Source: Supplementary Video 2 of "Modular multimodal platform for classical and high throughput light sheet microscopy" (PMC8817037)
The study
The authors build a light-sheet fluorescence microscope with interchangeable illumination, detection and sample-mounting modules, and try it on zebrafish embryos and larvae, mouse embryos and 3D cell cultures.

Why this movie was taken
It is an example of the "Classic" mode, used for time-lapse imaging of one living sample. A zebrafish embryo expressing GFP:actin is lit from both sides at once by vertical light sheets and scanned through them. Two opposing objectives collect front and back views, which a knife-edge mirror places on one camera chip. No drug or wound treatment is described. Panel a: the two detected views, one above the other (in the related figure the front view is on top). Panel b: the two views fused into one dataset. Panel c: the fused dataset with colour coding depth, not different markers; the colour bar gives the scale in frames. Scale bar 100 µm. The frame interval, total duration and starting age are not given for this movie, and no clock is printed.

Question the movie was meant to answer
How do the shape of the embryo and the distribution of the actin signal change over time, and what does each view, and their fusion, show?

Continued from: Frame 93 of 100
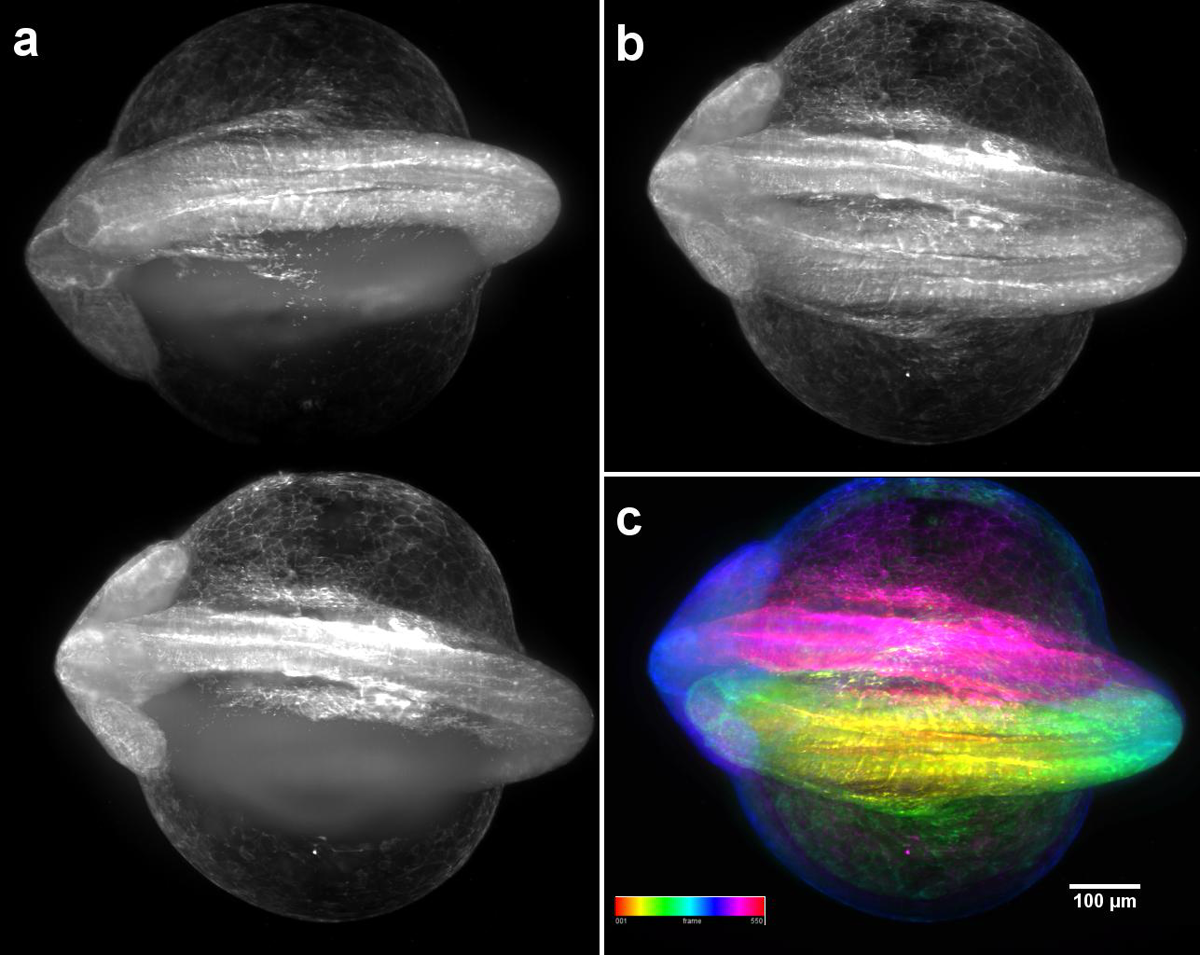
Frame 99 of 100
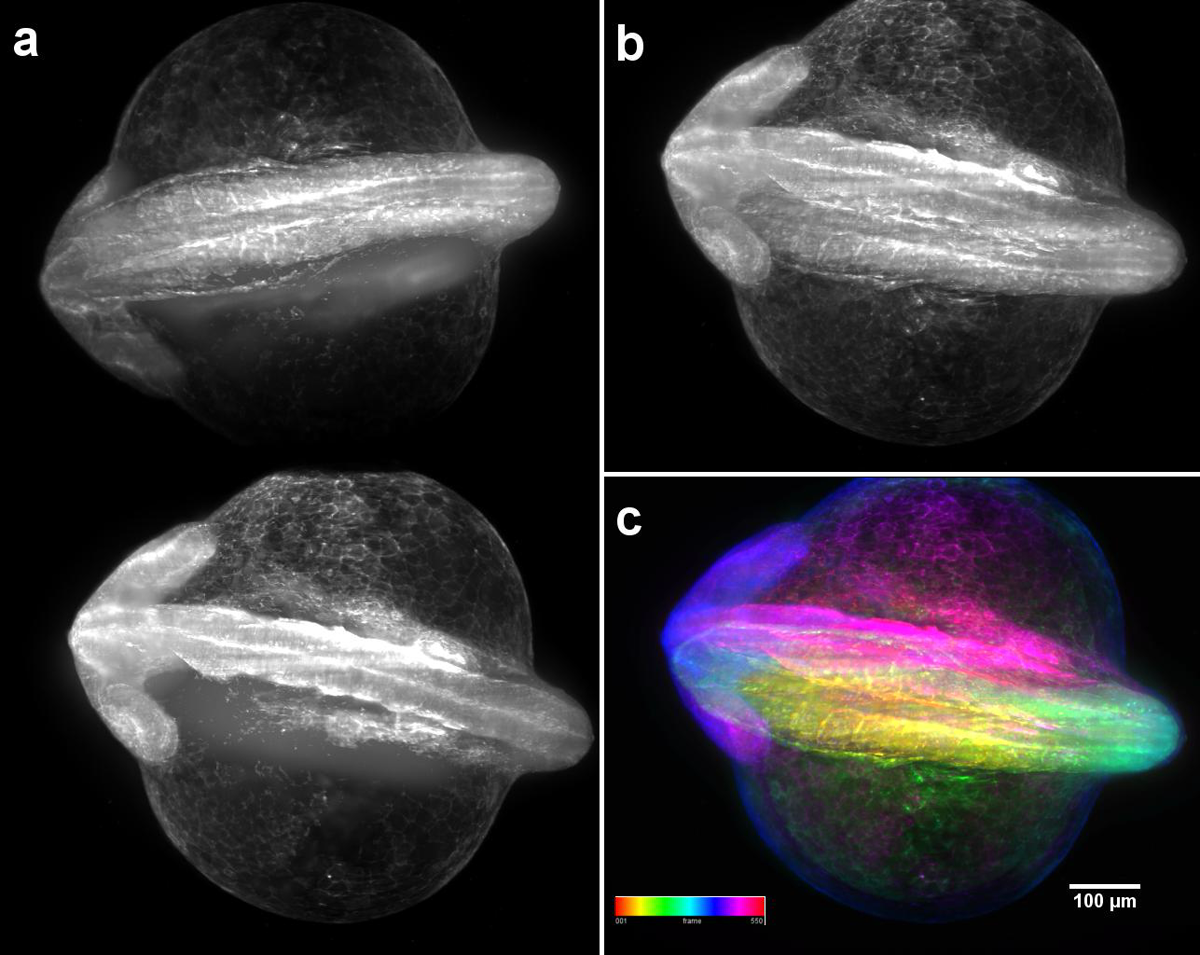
The embryo extends its segmented trunk and shapes its optic vesicles, while rolling about its head-tail axis. In the fusion, the front band and a bright spot on the back yolk move in opposite directions, the spot by about 35-40 µm. Rolling therefore probably explains much of the closing gap between the bands, which are two arms of one axis overlapping at different depths rather than merging.

On the front, rows of transverse GFP:actin lines about 45–50 µm apart now stand on both sides of the axial lines, clearest at frames 96–98 and lying closer to the tail bud than before. This is a somite series, with new boundaries probably added tailward. Scattered cells beside this band mostly disappear into its sharpened edge, fitting continued convergence. On the back, the neural axis gains a scalloped border, mainly from frame 96; this may reflect brain or somite segmentation, but is not resolved. The trunk bend narrows in profile from about 140 to 100 µm; condensation or the changed view could cause this.

The optic vesicles' rear tips stand freer, and a curved inner outline in one suggests a folded epithelium around a narrow lumen, not yet clearly a cup. The ringed patch, probably Kupffer's vesicle, passes with the tail tip around the embryo's edge beside the head and is lost from view by frame 99, so its loss is not evidence of collapse.

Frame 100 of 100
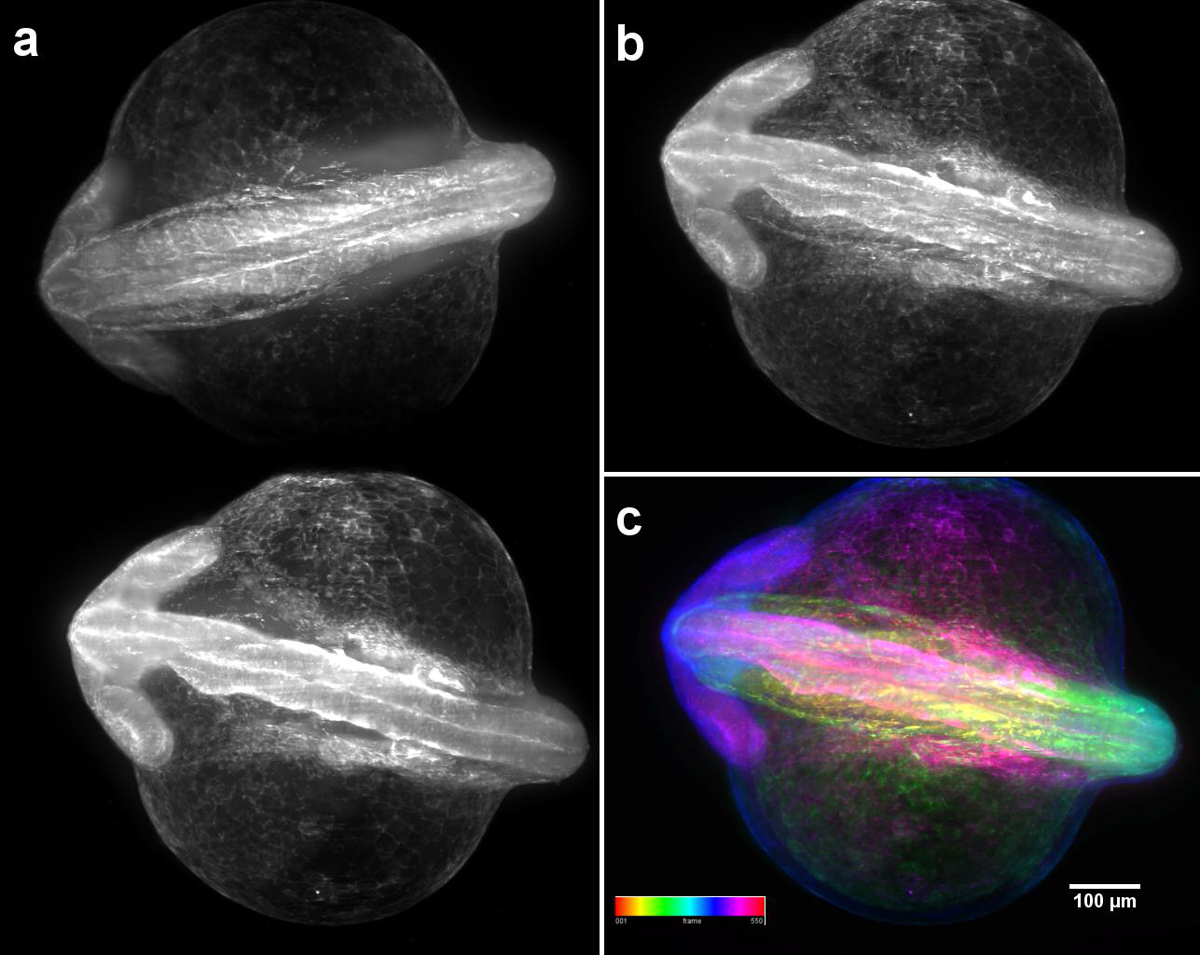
The embryo mainly rolls further about its head-tail axis, bringing the two arms of its wrapped axis almost directly opposite each other. In the fusion, the front band shifts one way while the bright spot on the back yolk moves about 25-30 µm the other way. The greater overlap of the bands is therefore not evidence of merging.

On the back, granular cells now flank both sides of the axis, and a dark cleft separates its scalloped border from the cells on the lower side. The compact core is probably the neural rod, and the outer cells converging mesoderm or neural crest. Rolling and sharper viewing could expose this cleft without new separation. The optic vesicles scarcely change, though one still shows its curved inner outline.

The front face shows the posterior trunk, with axial lines, somite boundaries and a tail end that overlaps the head. Depth coding shows both bands continuing through the bend opposite the head. The embryo therefore most simply has one axis, head and hindbrain on the back, trunk in profile at the bend, and tail on the front.

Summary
One large yolk cell is covered by a spreading epithelium, the enveloping layer, and deep cells beneath it then gather into a body axis that wraps around the yolk. Over frames 1–23 the epithelial margin advances from roughly half cover to past the equator, unevenly between flanks. Its scalloped GFP:actin edge straightens into a thin line as the hazy yolk band ahead narrows. In other zebrafish work, contraction and flow of actomyosin in the yolk syncytial layer help pull this margin (PMC8585776). By frames 25–40 the ring closes from about 470 µm to a compact 30 µm patch, which is lost by frame 49 as the embryo rolls.

From about frame 51 dense tissue narrows on the back, from about 340 to 100 µm by frame 72, while the embryo lengthens from about 645 to 755 µm, consistent with convergence and extension. The tail bud, on the front face, reaches the head by about frame 72. Paired lobes, most likely optic vesicles, are clear by frame 68 and free at their rear tips by frame 93. Somite boundaries appear on the front-face trunk from about frame 76 and form a series by frames 93–98. The last frames also show strong rolling.

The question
The movie answers this clearly for overall shape and partly for actin. The embryo goes from a near-sphere (frame 1) through a pinched, lopsided form (frame 23) to a yolk nearly encircled by its axis, about 770 µm from head to trunk bend (frames 80–100). GFP:actin goes from a polygonal cap to a marginal ring (frame 23), a closure patch (frames 36–46), then axial borders and somite boundaries (frames 59–100). Uneven illumination, rolling and rescaled display prevent reading brightness as actin amount.

Each view shows its near face: in frame 93, optic lobes and neural axis on the back, segmented trunk and tail bud on the front. Fusion joins them, and depth coding shows the two arms continuing around the bend.

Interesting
1. A ringed patch about 60 µm wide lies in the tail bud at the end of the axial lines (frames 86–98), following a smaller oval there from frame 73. It is probably Kupffer's vesicle, the left-right organiser. I am confident it travels with the tail tip, moderately sure of its identity. A *sox17* reporter, which labels vesicle cells (PMC5800858), would decide.

2. The margin advances unevenly, each flank lagging and then catching up (frames 10–23). Local differences in pulling or resistance could cause this. I am moderately sure of the asymmetry, since tilt contributes. Registering rotation, then combining myosin imaging with laser cuts around the margin, would test it.

3. A clear zone 45–60 µm wide opens behind the actin edge near frame 23, then disappears by frame 36. The enveloping layer may temporarily outpace deep cells. I am moderately sure of the gap, less of its size, because foreshortening and lighting matter. Separate nuclear labels for both layers would measure their speeds.

